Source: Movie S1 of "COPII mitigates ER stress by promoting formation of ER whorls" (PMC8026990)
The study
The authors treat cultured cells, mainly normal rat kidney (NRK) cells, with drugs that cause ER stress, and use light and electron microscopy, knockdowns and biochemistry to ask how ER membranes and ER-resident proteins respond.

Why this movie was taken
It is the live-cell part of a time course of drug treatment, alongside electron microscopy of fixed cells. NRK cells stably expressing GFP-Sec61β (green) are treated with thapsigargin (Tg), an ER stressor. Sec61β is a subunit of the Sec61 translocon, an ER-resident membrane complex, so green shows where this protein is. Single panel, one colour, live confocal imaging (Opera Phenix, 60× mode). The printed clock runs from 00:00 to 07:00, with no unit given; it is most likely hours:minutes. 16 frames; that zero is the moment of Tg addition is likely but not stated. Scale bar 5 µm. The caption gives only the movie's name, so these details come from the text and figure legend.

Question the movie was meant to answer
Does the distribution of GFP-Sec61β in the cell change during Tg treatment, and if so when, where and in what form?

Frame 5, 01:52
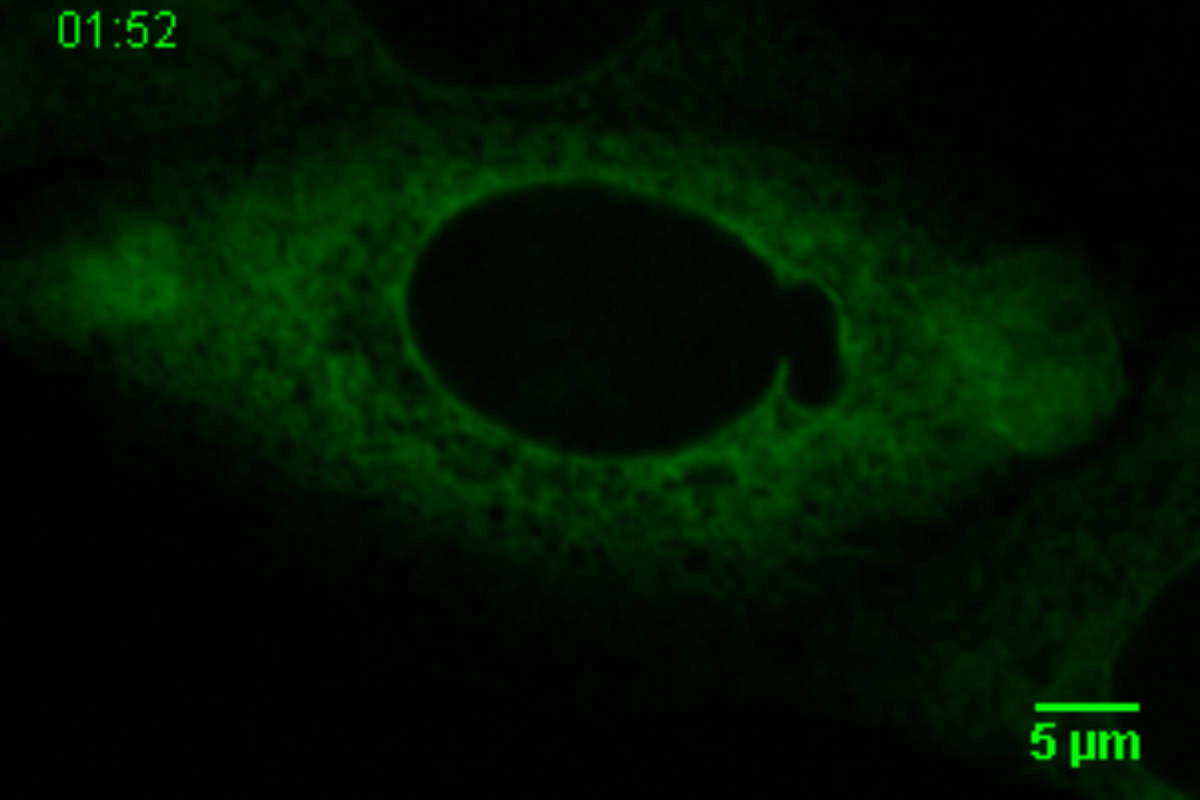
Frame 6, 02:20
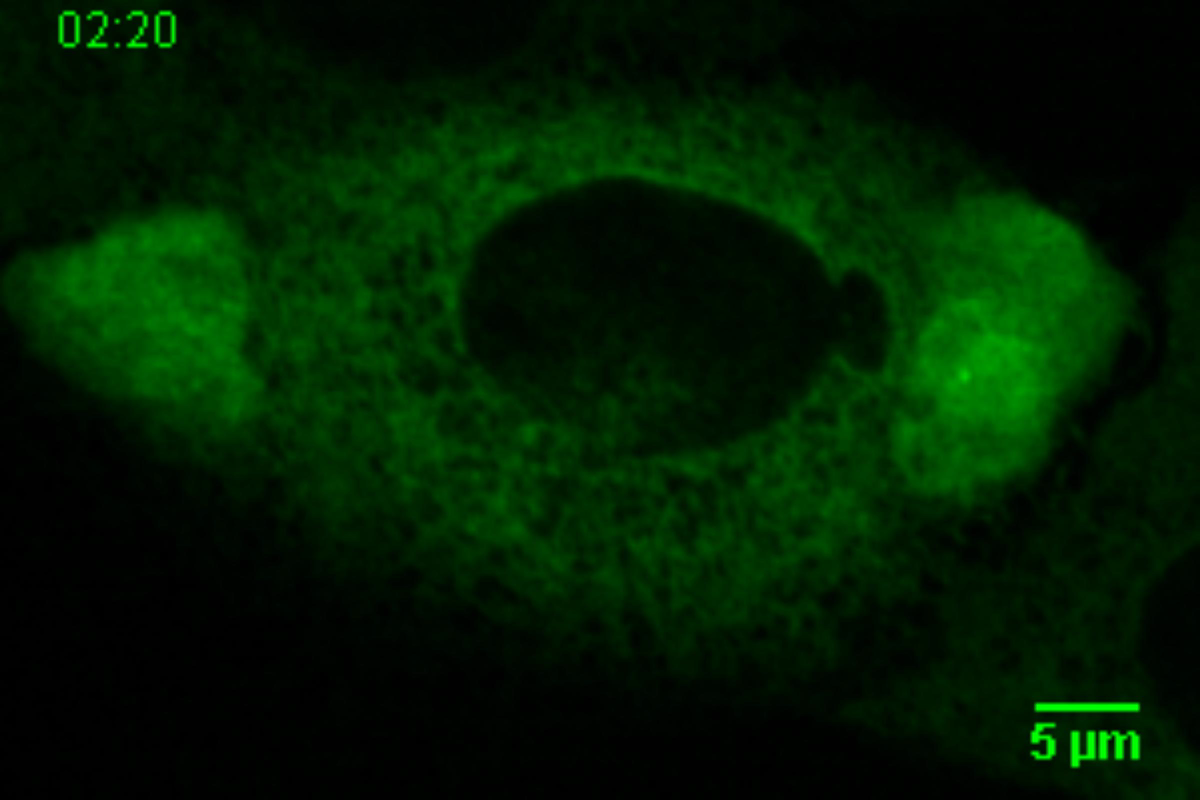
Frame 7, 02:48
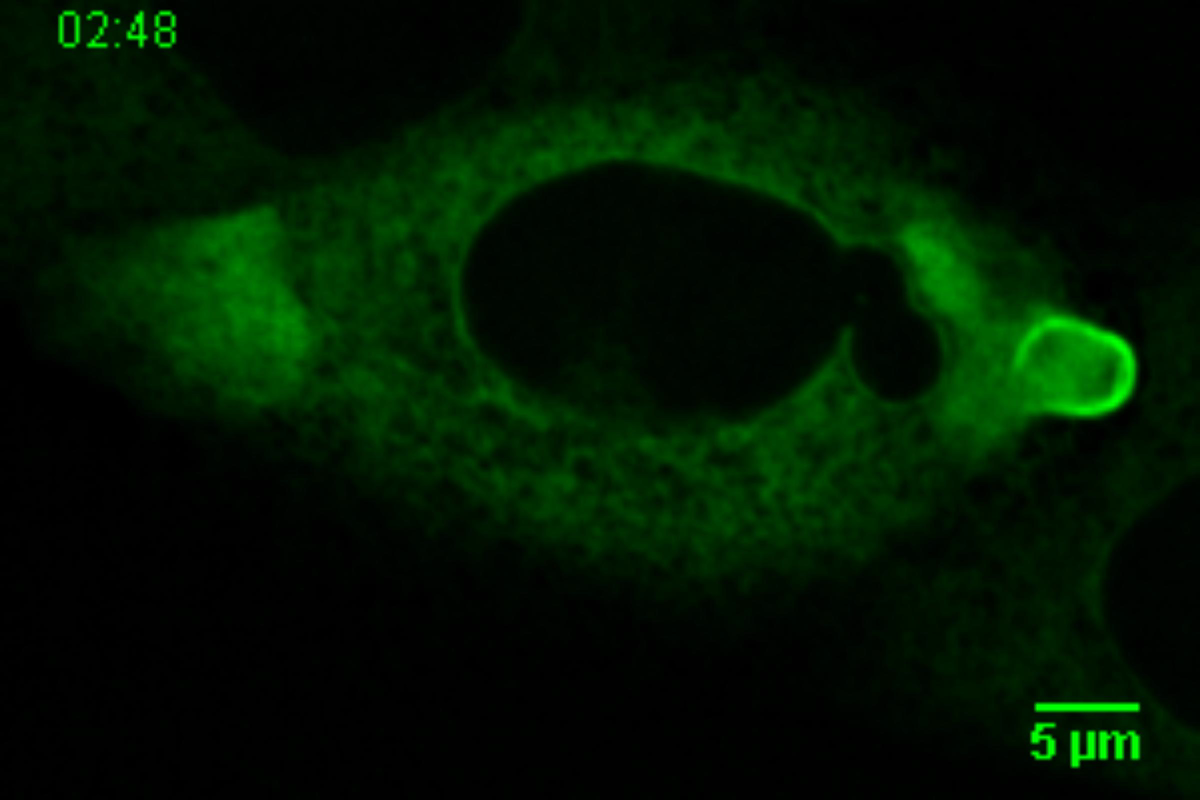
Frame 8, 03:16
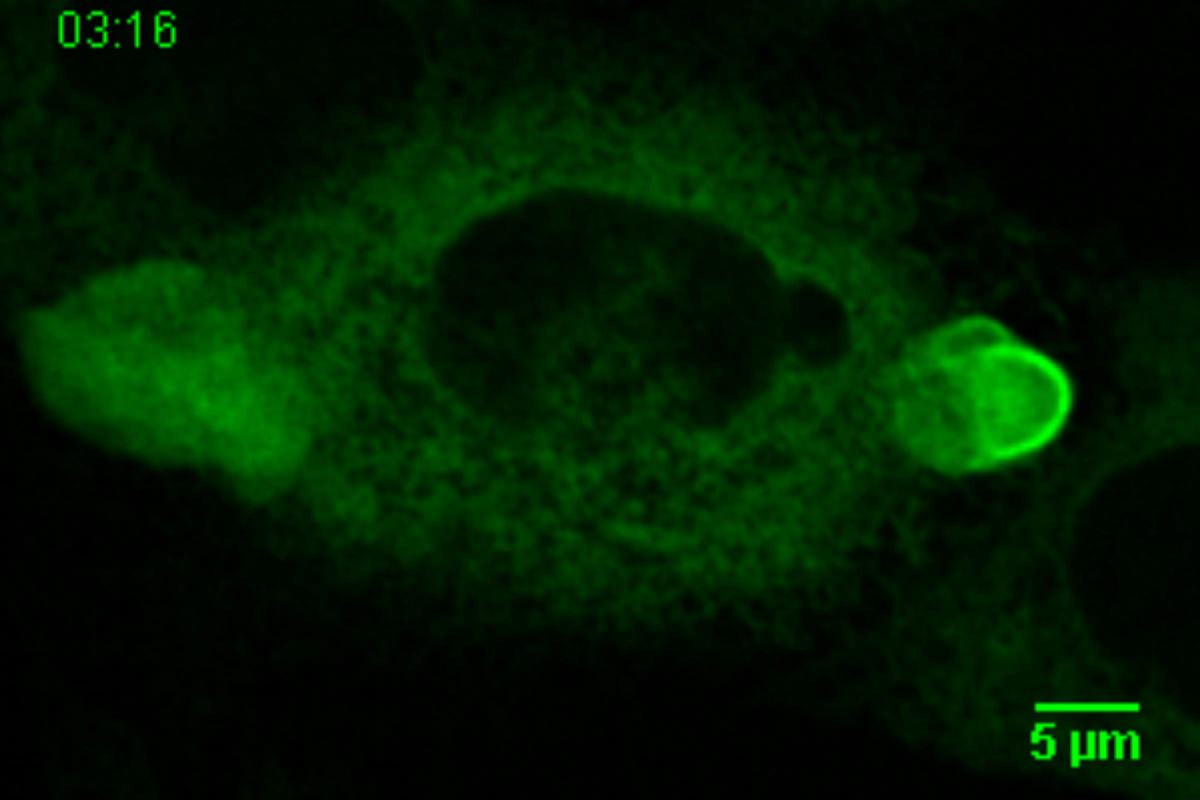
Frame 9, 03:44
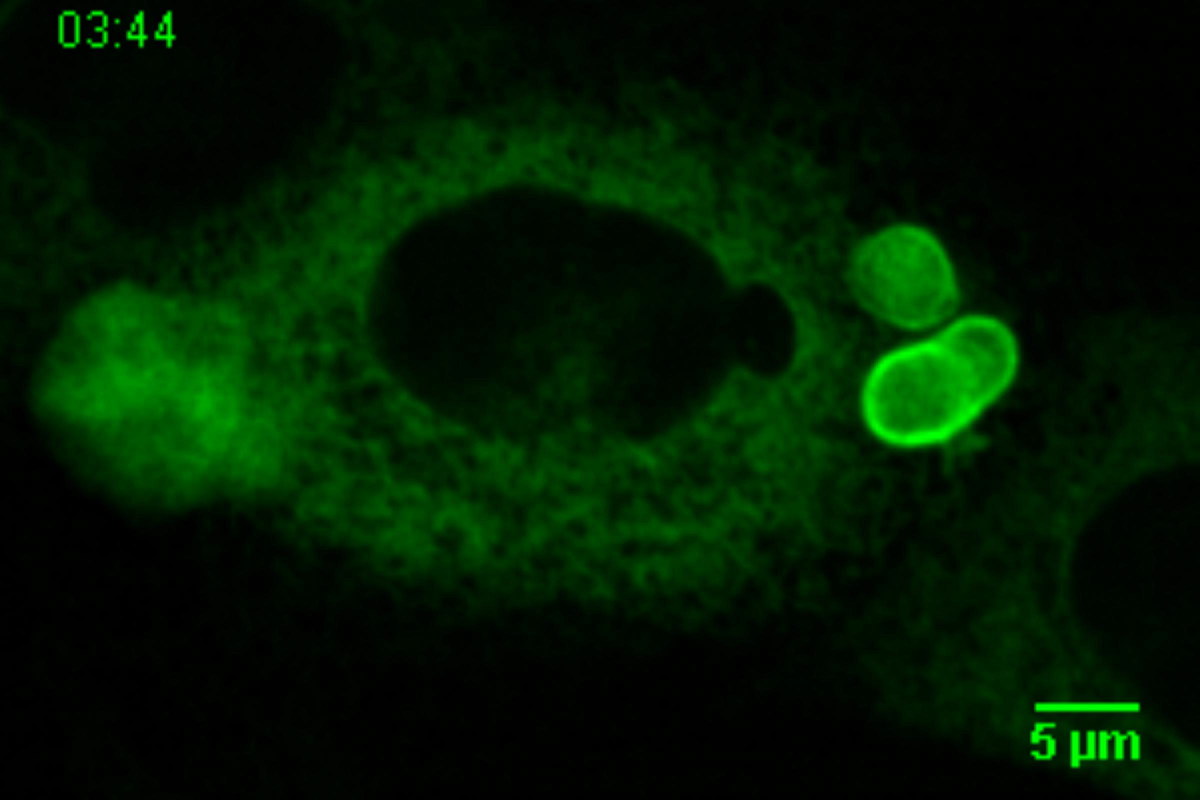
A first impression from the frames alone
Gathering starts at both poles together, but wrapping starts more than two hours apart. Seen: diffuse Sec61β-rich patches appear at both cell ends by 01:52 and are dense masses at both by 02:20. The first bright shell forms beside the neighbour at 02:48, whereas the far mass stays rimless through 04:40 and shows its first loop at 05:08. Inference: a cell-wide signal may permit ER gathering, while wrapping waits for a rare local event such as a nucleating vesicle cluster, a curvature factor or a critical packing density. A uniform stress signal alone would not predict such a lag within one cytoplasm. Limits: one cell, one optical plane, 28 min sampling.

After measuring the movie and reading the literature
Two ER masses wrap two hours apart
In the one drug-stressed rat kidney cell filmed, membrane-rich patches form at both ends within the same half hour, but one end is seen to turn into bright membrane shells about two hours before the other; the movie does not show why.

What cannot be tested comes first: there is one movie, one cell, one pair of masses and one plane, so neither generality nor cause can be established.

Thapsigargin makes the ER of NRK cells gather Sec61-rich membrane into dense masses, from which multilayered whorls emerge (source text). In the filmed cell the two ends gather within the same half hour but wrap hours apart. Dense masses stand at both ends at 02:20 (72 and 106 µm2). Fainter patches at 01:52 are visible, but my masks did not separate them from ordinary perinuclear ER. A ridge measure jumps on the right from 0.24 to 0.63 at 02:48. On the left it stays at 0.19-0.26 in six of six frames to 04:40 and rises to 0.45 at 05:08. Local-contrast images agree, with the right rim as positive control. The lag is 2 h 20 min, bounds 1 h 52 min to 2 h 48 min. The left mass then converts within about an hour of its last rimless frame.

Three results speak against a simple reading. The ends were not equal: at 02:20 the right had a dense core (peak 148 against 111 grey levels). The left matched this raw level by 03:44 and had three times the dense area by 04:12 without a rim, yet relative to surrounding ER it stayed below the right's value. So slower packing is as good a cause as a rare local trigger. And focus moved: both first rims appear in the only two clean mid-nuclear frames after 02:00. A hidden rim is still less likely, because the left was rimless in the clean frame at 02:48, right rims were visible in all four hazier frames that followed, and the bulk mass was still present at 04:40 and gone by 05:36. A small loop above the plane is not excluded.

Figure 3d prints the lag in its 4 h panel, but the passages read do not discuss it. Figure S4 shows mass then rim in two of two further cells; neither firmly repeats the lag. Sec22b knockdown already separates precursors from whorls. The nearest other study, in HEK293T cells, reports whorl number rising over 1-5 h of thapsigargin, so staggered appearance is known. What is left as new is a single pair of masses in one cell, one waiting while the other is already wrapped. I call this a new case of a known kind, with an untested nucleation reading.

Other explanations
1. Slower packing on the left with one density threshold (about 0.4). For: denser right core at 02:20; ER-normalised left density stayed below the right's value to 04:40. Against: raw grey levels matched by 03:44, and three times the dense area by 04:12. The answer depends on normalisation, and the right's density just before wrapping fell between frames.
2. Rim hidden outside the plane before 04:00 (about 0.15-0.2). For: a check. Against: left rimless in frame 7; rims visible in hazy frames 8-11 and 14, 16; the bulk rimless mass is present to 04:40 and absent after 05:36. A small loop above the plane is not excluded. Needs a z-stack; none available.
3. Display or saturation (<0.03): the left mass's smoothed peak was at most 150 of 255 while rimless, and it shares the display with the right.
4. The two masses belong to different cells (<0.1): both look continuous with the ER round one nucleus; no membrane marker to prove it.
5. Contact with a neighbour triggers early wrapping (about 0.05): neighbours adjoin both ends, so it does not discriminate; untested.

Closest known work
Nearest: PMC8865080 (opened). Same: live GFP-Sec61b cells (HEK293T) in Tg; first whorls at 0.5-1 h, whorl number rising over the next 1-5 h, about 21% of cells with whorls at 1 h, so staggered appearance is known. Left as new: two visible masses followed in one cell, one rimless while the other is already rimmed, for about 2 h. Source PMC8026990 (opened): same cell, precursor-to-whorl sequence, Sec22b separates the steps; prints but does not discuss the lag. PMC8430881 (opened in passages): plant HMGR OSER grows at the edge and compacts inward; no lag between bodies. PMC3618057 (opened in passages): YFP-Langerin stacks, no timing. PMC3544793 (Yip1A whorls): abstract only.

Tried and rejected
First segmentation (1.5x a fixed box) merged the whole cell in late frames; replaced by end-limited masks, which still could not pick out the 01:52 patches. Nuclear mask failed at frame 8 (65 µm2). A density threshold was neither supported nor rejected: raw and normalised values disagree. Neighbour contact does not discriminate. Fig. S4 was not accepted as a second case of the lag. Six searches found no within-cell lag; that covers open papers' titles and abstracts only.

